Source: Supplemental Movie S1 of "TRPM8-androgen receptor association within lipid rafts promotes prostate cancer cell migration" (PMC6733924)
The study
The authors use cultured human prostate cancer cells to ask whether androgens and the androgen receptor affect the ion channel TRPM8, calcium in the cytosol, and cell migration.

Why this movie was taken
It is the recording without steroid treatment, to be compared with a second movie of cells given 10 nM testosterone for 15 min beforehand. The cells are PC3 cells overexpressing full-length TRPM8 (PC3-M8), stimulated with 10 µM icilin, a TRPM8 activator. The movie legend does not mention added androgen receptor, but the main text also cites the movies for cells carrying it, so this point is unsure. Green is fluo-4, a dye loaded into the cells that is brighter when cytosolic calcium is higher. Single confocal view, one panel, imaged at 1 Hz according to the legend. Many frames in the file are repeats. The moment of icilin addition, the total duration and the scale are not given for this file.

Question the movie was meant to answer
How does cytosolic calcium behave over time in individual cells stimulated with icilin without steroid treatment?

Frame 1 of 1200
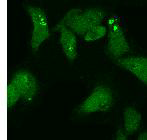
These PC3-M8 prostate cancer cells keep free cytosolic calcium low, around 100 nM in most resting cells, by pumping it out across the plasma membrane and into the endoplasmic reticulum. TRPM8, the cold- and menthol-sensitive cation channel they overexpress, opens a path down that steep gradient. In other work it conducts at the plasma membrane and, in prostate cells, can also release calcium from the ER. Icilin opens TRPM8 and needs calcium as a co-agonist to do so, so entry could at first reinforce itself, before channel desensitisation and the pumps restrain it. The experiment asks what time course results in each cell without testosterone.

About ten cells, some elongated and some touching neighbours, now show modest, fairly even fluo-4 signal through the cell body, with none standing out as strongly raised. This fits a resting state, but the time of icilin addition is unknown, so one frame cannot prove it. Fluo-4 is not ratiometric, so brightness differences between cells may reflect dye loading or thickness as much as calcium; each cell's change over time is the better measure. The intense spots in several cells, brightest at one end of an upper cell, are probably dye trapped in vesicles or lysosomes rather than local calcium release; if so, they should persist without flickering.

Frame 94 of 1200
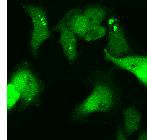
Calcium has begun to rise in the cytosol of some cells, after a flat baseline that supports the earlier reading of a resting state. Fluo-4 stayed steady until about frame 79; by frame 94 two cells at opposite edges of the field are very bright, and the neighbour of one, the lower central cell and a rounded part of the upper cluster have risen less. If new images came at 1 Hz and fill at least every second frame, each frame lasts 0.5 to 1 s and that step took roughly 8 to 15 s.

Near-simultaneous onset in cells that do not touch points to a shared stimulus, probably icilin arriving and opening TRPM8, though disturbance from adding solution could also contribute. The upper elongated cells and the lower right cell barely change, so responsiveness differs, perhaps through functional TRPM8 levels. One responder is bright into its thin process, so calcium is raised well beyond the cell body, but this cannot separate plasma-membrane entry from ER release. The spots persist through the rise, which favours trapped dye.

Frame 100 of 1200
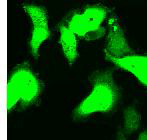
The cells that lagged are now joining the response, so an earlier note was too quick: the two upper elongated cells were slow rather than unresponsive. Within a few seconds, cytosolic calcium climbs steeply in the lower left neighbour, the lower central cell and the rounded cluster cell, then in that cell's partner, and last in the elongated cells. Fluo-4 now saturates the display in most responders, hiding their peaks.

Each cell starts slowly and then jumps, as expected if entering calcium helps icilin open TRPM8 or triggers ER release; neither is shown directly. In the lower central cell the rise begins at one side and fills the body, suggesting internal spread, although nucleus, dye and thickness could contribute.

A dim cell touching the bright cluster does not rise, which argues against efficient calcium spread through that contact. The lower right cell also stays low, and the spotted upper cell rises only modestly, perhaps reflecting less functional TRPM8.

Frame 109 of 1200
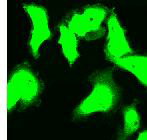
The last slow cells now join the response: calcium climbs steeply in the spotted upper cell, and a moment later in the lower right cell. My guess that both had less functional TRPM8 is weakened, since both become very bright; what clearly differs is delay, perhaps from local icilin arrival, channel number or the time needed to reach self-reinforcing entry or ER release.

In the spotted cell, fluo-4 brightens first in the middle of the broad body, probably around the nucleus, then fills the narrow end within a few seconds. The margin touching the bright neighbour stays dimmer, so calcium passing through that contact is unlikely to be the trigger, although thickness and nuclear dye could shape this pattern.

Early responders remain saturated, so calcium is still high, but a partial decline from the peak would be hidden. The dim cell beside the cluster still does not respond; low TRPM8, poor dye loading or poor health could explain it.

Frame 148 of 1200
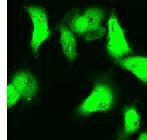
Calcium clearance now exceeds delivery in many cells, ending a plateau of roughly 40 frames (20–40 s at 1 Hz) for some. The elongated cell below the cluster and the inner cell of the lower left pair leave fluo-4 saturation near frame 141, then dim sharply by frame 148, as do the cluster cells, whose round centre fades last. The inner cell's edge neighbour only begins a slow decline, and the upper left cell falls less. Thin margins of the lower central cell fade before its body visibly does, so the decline probably began while saturation hid it.

Calcium-dependent TRPM8 desensitisation, depletion of a released ER store, and pumping by PMCA and SERCA could all contribute; icilin dilution or washout is not excluded.

Recovery does not simply follow onset order: the elongated cell near the cluster rose late yet falls early, whereas the right-edge and left-edge cells, the first to rise, only begin to dim. The spotted and lower right cells, the last to rise, remain largely saturated. Entry and clearance therefore probably differ between cells. The cell beneath the cluster stays dim throughout.

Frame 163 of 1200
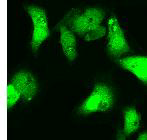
Calcium clearance now reaches the late responders. The spotted upper cell stays saturated until about frame 155, then falls quickly. Its margins and narrow end dim first, leaving a rounded central region bright a little longer, probably the nucleus, where calcium can leave only through the cytoplasm; cell thickness and nuclear dye could give the same pattern. The bright round part of the cluster fades close to its partner's level, the lower right cell dims, and the lower central cell stays saturated on only one side.

The spotted cell's spots reappear where they were before the rise, which supports dye trapped in compartments that do not follow cytosolic calcium.

The left-edge and right-edge cells, the first two to rise, recover far more slowly than the inner cell of the lower left pair: they remain bright and lose only a little fluo-4 signal, with no sign of a fresh rise. Continued entry or release, or slower extrusion, could explain this. Such different rates under the same bath argue against simple icilin washout as the only cause of recovery.

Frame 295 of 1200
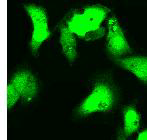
Several cells now begin a second cytosolic calcium rise after partial or near-complete recovery, so the response is not one transient. Over these 132 frames, 1 to 2 min at 1 Hz, the spotted cell dims to a low fluo-4 level, then slowly brightens again. In the cluster, one half rises first; its partner follows about 20 frames later, and both saturate by frame 273. The lower right cell falls, then jumps late, about 30 frames after the cell beside it in the corner, while the upper left and lower central cells climb from partial recovery.

This staggering points to cell-intrinsic cycles of entry, release and clearance. Refilled ER stores, store-operated entry or TRPM8 recovering from desensitisation could drive them; further icilin addition is not excluded. The spotted cell again brightens centrally, as nuclear dye or thickness would also produce.

The edge cells dim steadily, so their first response was prolonged rather than permanent. As the cluster fires, the elongated cell brightens modestly, mostly in the half that touches it, without a full transient. A weak signal passing through that contact is possible, as is a small intrinsic rise. The dim cell stays low.

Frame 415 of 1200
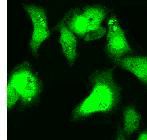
Calcium is now cycling in individual cells: several complete a second transient while others start a rise. Over these 120 frames, 1 to 2 min at 1 Hz, fluo-4 saturates in the upper left and spotted cells, then falls, the spotted cell only partly. The lower right cell drops abruptly between frames 355 and 375, returning to a low level. The lower left inner cell instead ramps slowly from its centre, then brightens across its body by frame 415. The lower central cell's body stays saturated, but its thin margins jump near frame 320 and then slowly fade, revealing a second transient that saturation hides.

Opposite changes at the same time argue against bath icilin alone setting the rhythm. In other work, calcium entering through TRPM8 activates phospholipase C, depleting the PIP2 the channel needs (PMC7153793); PIP2 recovery could probably reopen it. ER release and refilling could equally pace the cycles, and the ramp-then-jump fits either.

The cluster's halves dim most clearly after frame 355, then brighten together by frame 415, perhaps starting a third rise. Their shared timing leaves coupling between them possible, although the dim neighbour still does not respond.

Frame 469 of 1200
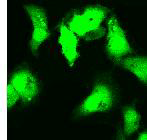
The calcium cycling continues, and it now includes the elongated cell below the cluster, which has shown only a modest rise since its first transient. Its fluo-4 brightens first in the half touching the cluster, and the far half follows about 10 frames later before the cell saturates to its tip, as calcium spreading through the cytoplasm or regenerative ER release would produce. A nucleus in that half could exaggerate the pattern.

The cluster's third rise is confirmed, and the elongated cell follows it by about 10 frames. It also brightened weakly with the cluster's second rise, so a gap-junction or ATP signal could help trigger it, with full firing perhaps needing recovered excitability; matching by chance remains possible. The dim neighbour still does not respond.

In the lower left pair, the edge cell rises modestly about 8 frames after the inner cell's jump and then stays raised, which suggests a similar link. Elsewhere, clearance wins in the lower left inner cell after a peak of roughly 40 frames (20–40 s), and in the lower central cell after its long plateau. The spotted, lower right and, more weakly, upper left cells are climbing again, so cells remain out of phase.

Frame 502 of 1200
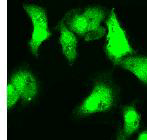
Calcium clearance now ends the third transient in the cluster and the second in the elongated cell below it, while the spotted cell reaches its third peak. Over these 33 frames, the spotted cell's calcium spreads into its narrow end and stays high, and the cluster and elongated cell leave fluo-4 saturation and fall. PMCA and SERCA pumping, with TRPM8 desensitisation or store depletion, could end each peak, but these data cannot rank them.

The elongated cell dims first in its far half; the half touching the cluster, which had brightened first, fades last. A thicker region or a nucleus would cross saturation earliest on the way up and latest on the way down, so my earlier hint of spread from the cluster is weakened. The cluster's left half likewise keeps a round bright centre.

The upper left and lower right cells keep ramping from their central regions. The lower left edge cell holds the modestly raised level it had already reached while its neighbour falls, so clearance runs separately in the two cells. The dim neighbour remains silent.

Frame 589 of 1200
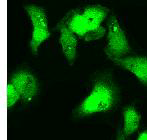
Cytosolic calcium oscillations continue, and the cluster now fires a fourth transient while other cells finish theirs. Over these 87 frames its two cells decline to a trough, then fluo-4 climbs slowly, most clearly in the left cell's round centre, until both jump by frame 589, about 170 frames after their previous jump (1.4 to 2.8 min at 1 Hz). The slow ramp before a fast jump fits calcium building to a threshold for regenerative ER release or TRPM8 reactivation, but fluo-4 cannot separate the two.

The elongated cell touching the cluster is still low as the cluster jumps. That does not yet weaken a link between them, because it lagged the cluster by about 10 frames last time.

The upper left and lower right cells complete their ramps, hold saturation for about 50 frames, then clear calcium by frame 589. They do not touch, so similar timing alone does not demonstrate coupling. The spotted cell falls quickly, then more slowly, its probable nuclear region again fading last. The lower central cell creeps upward, and the dim neighbour remains silent.

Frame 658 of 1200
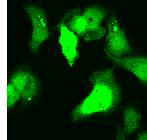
The elongated cell below the cluster now fires again, following the cluster's fourth transient. Its cluster-facing half reaches half its rise about 14 frames after the cluster's right cell does, the far half about 16 frames later, and the far tip is filled by frame 635. It has now followed the cluster's third and fourth transients fully and its second only weakly, so a gap-junction or ATP signal that gives a full response only once the cell has recovered is plausible. Similar intrinsic periods could still produce this, and nucleus or thickness could produce the repeated direction.

The cluster clears calcium from about frame 637, leaving its round centre bright, while the elongated cell remains saturated. The dim neighbour stays silent.

The lower central cell's slow ramp turns into a jump between frames 623 and 635: its thin margins brighten, revealing a rise that saturation hides in the body. The upper left and lower right cells return toward low calcium, while the spotted and lower left inner cells begin to brighten centrally.

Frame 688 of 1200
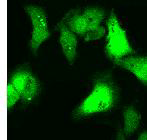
The spotted cell now fires its fourth calcium transient, while the elongated cell below the cluster clears its third. Over these 30 frames (15–30 s at 1 Hz), the spotted cell's fluo-4 climbs in its probable nuclear region until that region saturates near frame 680. The rise then spreads through the broad body and is entering the narrow end by frame 688. This repeats the ramp-then-jump expected as calcium approaches a threshold for regenerative ER release or TRPM8 reactivation. Its last two jumps are about 210 frames apart, against roughly 170 between the cluster's last two, which modestly favours cell-specific pacing over a shared bath rhythm.

The elongated cell holds its peak for about 50 frames, then falls within about 20, its far half first, so pumping and sequestration outrun delivery abruptly. Its trapped-dye spots re-emerge.

The lower central cell's margins fade while its body stays largely saturated, showing a decline otherwise hidden. The cluster settles to a trough, the lower left inner cell keeps ramping centrally, and the dim neighbour remains silent.

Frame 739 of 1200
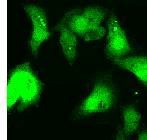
The inner cell of the lower left pair now fires its third calcium transient. Its fluo-4 creeps up in the probable nuclear region until about frame 703, then jumps to saturate nearly the whole body by frame 725. Its jumps have been roughly 300 to 320 frames apart, against about 210 in the spotted cell, so pacing again looks cell-specific, perhaps set by store refilling or TRPM8 recovery.

The touching edge cell drifts down slightly, then jumps to near saturation with its half rise about 14 frames after its neighbour's. It also rose modestly some 8 frames after the inner cell's previous jump, so it has now followed both. A gap-junction or ATP signal could have triggered it; two events cannot exclude chance.

Clearance wins in the spotted cell after roughly 35 frames at saturation, and its trapped-dye spots re-emerge. The lower central cell declines more gradually, fitting slower net removal or continuing delivery. The upper left and lower right cells begin ramping centrally, while the cluster and elongated cell stay low and the dim neighbour silent.

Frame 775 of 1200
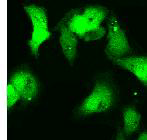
The cluster now fires its fifth calcium transient, as the lower left inner cell clears its third. Fluo-4 ramps for several tens of frames in the round centre of the cluster's left cell, then both cells jump by frame 775, about 190 frames after their previous jump. The last two intervals were close to 170, so the cycle has lengthened slightly; slower store refilling or TRPM8 recovery could do this.

The upper left cell ramps centrally and fills its narrow ends at nearly the same time. It does not touch the cluster, so chance or a diffusible signal is possible, but not transfer through contact. The elongated cell is still low, though it previously lagged the cluster by 10 frames or more.

In the lower left inner cell, calcium falls from about frame 751, the probable nucleus last, while its edge neighbour declines later. Clearance thus remains separate despite their near-joint onset. The right-edge cell, long at an intermediate level, drifts slightly upward. The spotted cell completes its recovery.

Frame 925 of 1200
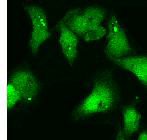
Calcium clearance now dominates: the cluster and upper left cell end their transients, and over these 150 frames no other cell visibly makes the fast jump to saturation. Both stay saturated for about 40 frames, then fall together between frames 825 and 850 and settle low, the cluster's round centre last. Their matched rise and fall without contact leaves a diffusible signal or chance possible.

The elongated cell again follows the cluster, reaching half its rise about 14 frames later and brightest in the half that touches it, but this transient is partial: it peaks near frame 805 and fades with the cluster. It then creeps up around frame 900 without jumping. Any cluster signal therefore seems to reach it but to stay below the threshold for a full response.

The cycling appears to be slowing. The spotted cell, whose last two intervals were about 160 and 210 frames, remains low roughly 240 frames after its last jump; the lower left inner cell keeps falling and the lower right cell only ramps slightly. Lasting TRPM8 desensitisation, PIP2 loss or incompletely refilled stores could slow the approach to threshold. The right-edge cell's small rise also fades. The lower central and left edge cells still hold raised calcium, so delivery has not ceased everywhere. The dim neighbour stays silent.

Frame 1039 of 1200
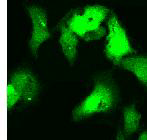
Calcium cycling has slowed but not stopped: the cluster fires its sixth transient and the spotted cell its fifth. Over these 114 frames (1 to 2 min at 1 Hz), the spotted cell's fluo-4 creeps up in its probable nuclear region around frames 955–970, pauses until about frame 1000, then strengthens there, saturates the body and is entering the narrow end by frame 1039. The cluster's left centre ramps more weakly before both of its cells jump between frames 1020 and 1039.

The intervals have lengthened to about 260 frames in the cluster and about 350 in the spotted cell. Large, fast jumps after long waits suggest that reaching threshold is slower while the regenerative step survives, as slower store refilling or TRPM8 recovery would produce.

The corner cell beside the lower right cell makes a smaller transient, peaking near frame 970, which its neighbour does not follow. The lower right cell's signal gradually falls without a jump, and the elongated cell's creep also fades, so both rises probably stayed subthreshold. The right-edge cell clears calcium further, while the lower central cell stays raised and brightens slightly. The dim neighbour remains silent beside the saturated cluster.

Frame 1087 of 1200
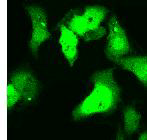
The elongated cell below the cluster now fires its fourth full calcium transient. From a low level its fluo-4 brightens first at the cluster-facing end, reaching half its rise about 12 frames after the cluster's right cell, and the far half follows within about 6 frames. It had no strong ramp of its own. This repeats the delay of roughly 10 to 20 frames seen after each later cluster transient, including the partial rises after the second and fifth, which strengthens the idea that a gap-junction or ATP signal from the cluster triggers it. Whether the response is full or partial probably depends on store or TRPM8 recovery in the elongated cell.

The lower central cell turns its long drift into a faster rise: its body saturates and its thin margins peak near frame 1065, then fade, about 425 frames after its last jump and longer than its earlier waits of roughly 225 and 310. The spotted cell stays saturated for roughly 40 frames, then clears calcium, narrow end first and probable nucleus last. The right-edge cell, after its long decline, starts a modest rise. Several cells rising close together leaves a diffusible signal or chance open. The cluster's plateau is ending, and the dim neighbour stays silent between responding cells.

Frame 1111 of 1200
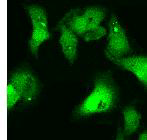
Calcium clearance now ends the cluster's sixth transient and the elongated cell's fourth full one almost together. Both leave fluo-4 saturation and drop sharply by about frame 1103, then decline more slowly, as expected if PMCA and SERCA pumping slows once calcium is lower. The cluster's round centre and the elongated cell's cluster-facing half again fade last. After the cluster's fourth transient the elongated cell outlasted the cluster, so even if a cluster signal triggers it, the length of its peak is probably set by its own entry, release and clearance.

The lower central cell loses calcium more slowly: its margins fade and its saturated core shrinks. The spotted cell settles, its trapped-dye spots clear again. Meanwhile the right-edge cell holds the level it has just regained and the upper left cell continues a slow central ramp, so cells remain out of phase.

The dim neighbour stays silent. Its centre is darker than its rim, unlike the responders, so its dye may be compartmentalised and report cytosolic calcium poorly, which weakens its use as evidence against coupling.

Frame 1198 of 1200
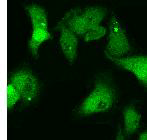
Calcium clearance dominates to the end of the recording, but the upper left cell is still building toward another possible transient. Over these 87 frames its fluo-4 creeps up in the probable nuclear region until the centre nears saturation, without the fast jump. More than 420 frames have passed since its last jump, while its earlier intervals were about 185, 220 and 265, so it too has slowed progressively. The lower right and lower left inner cells stay below threshold and have not jumped for roughly 690 and 490 frames, longer than any wait they showed before.

The lower central cell loses its saturated core by about frame 1140, then declines gently, as slow extrusion or continuing delivery would produce. The cluster, elongated and spotted cells settle low, so the cluster's bright round centre is not fixed, while both edge cells stay well above their resting level.

Overall, without steroid, icilin-stimulated cells show staggered, repeated calcium transients that lengthen in interval, and some stop. Desensitisation and store refilling remain candidate causes; external calcium removal or TRPM8 block could test the need for entry. Any testosterone effect needs the companion movie.

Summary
Resting PC3-M8 cells keep cytosolic calcium low by pumping it out and into the ER; icilin opens TRPM8, which in other work admits calcium and can also release it from the ER. At least every second frame is a new image, so at 1 Hz the recording lasts about 600 to 1200 s (0.5–1 s per frame), longer than about 400 distinct images would suggest. Fluo-4 is flat until frame 79. Two cells then rise, and nearly all the others follow by frame 109. Most hold the peak for about 40 frames and clear from frames 141 to 163; edge cells decline more slowly. Second rises are under way by frame 295, and staggered, mostly ramp-then-jump transients continue. The cluster's six jumps fall near frames 95, 241, 415, 583, 773 and 1031. By frame 1198 many cells are low, but the edge cells and lower central cell remain raised and the upper left cell is ramping. TRPM8 desensitisation, store release and refilling, and PMCA and SERCA pumping are candidate causes.

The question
Without steroid, most cells show an initial large calcium transient, then repeated, out-of-phase transients; the edge cells decline slowly with only smaller or late rises, and one dim cell never visibly responds. The movie answers the descriptive question partly, and clearly for relative timing: frames 1–79 show baseline, 80–109 onset, 141–163 first recovery, 220–775 repeated cycling, and 925–1198 slowing. Saturated fluo-4 hides peak sizes and plateau shapes, and absolute times are uncertain by a factor of two. In the companion recording of testosterone-treated cells, responders make one large transient and then decline with only small later fluctuations, so repeated large transients distinguish this field; one field each cannot establish a testosterone effect. With no marked icilin addition, vehicle control, TRPM8-negative cells or calcium removal, the movie cannot prove that icilin acting through TRPM8 drives every transient, or separate entry from ER release.

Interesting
1. Intervals between jumps lengthen, while jumps stay large and fast: in frames, about 170, 190 then 260 in the cluster; 160, 210 then 350 in the spotted cell; 225, 310 then 425 in the lower central cell; and 185, 220 then 265 in the upper left cell. The lower right and lower left inner cells stop after three. Reaching threshold may slow through TRPM8 desensitisation, PIP2 loss or slower store refilling. I am fairly sure of the slowing, unsure of the cause. Test by removing external calcium, blocking SERCA, or blocking TRPM8 mid-train, with unsaturated imaging.

2. The elongated cell rises about 10 to 20 frames after each of the cluster's five later transients, starting in the half that touches the cluster: fully after the third, fourth and sixth, partially after the second and fifth. The lower left edge cell likewise follows both later transients of its touching neighbour, by about 8 and 14 frames. In the elongated cell the timing match exceeds that of every time-shifted version of its trace, so gap-junction or ATP signalling is likely enough to test; confidence is moderate, because there are few events and one field. Test by uncaging calcium in one cluster cell, with gap-junction blockers or apyrase.

3. Several cells ramp in a probable nuclear region before jumping, and it fades last. This could mean perinuclear release and slow nuclear exchange. The pattern is clear, but thickness, dye and saturation could produce it. Test with separate nuclear and cytosolic ratiometric sensors and a nuclear marker.

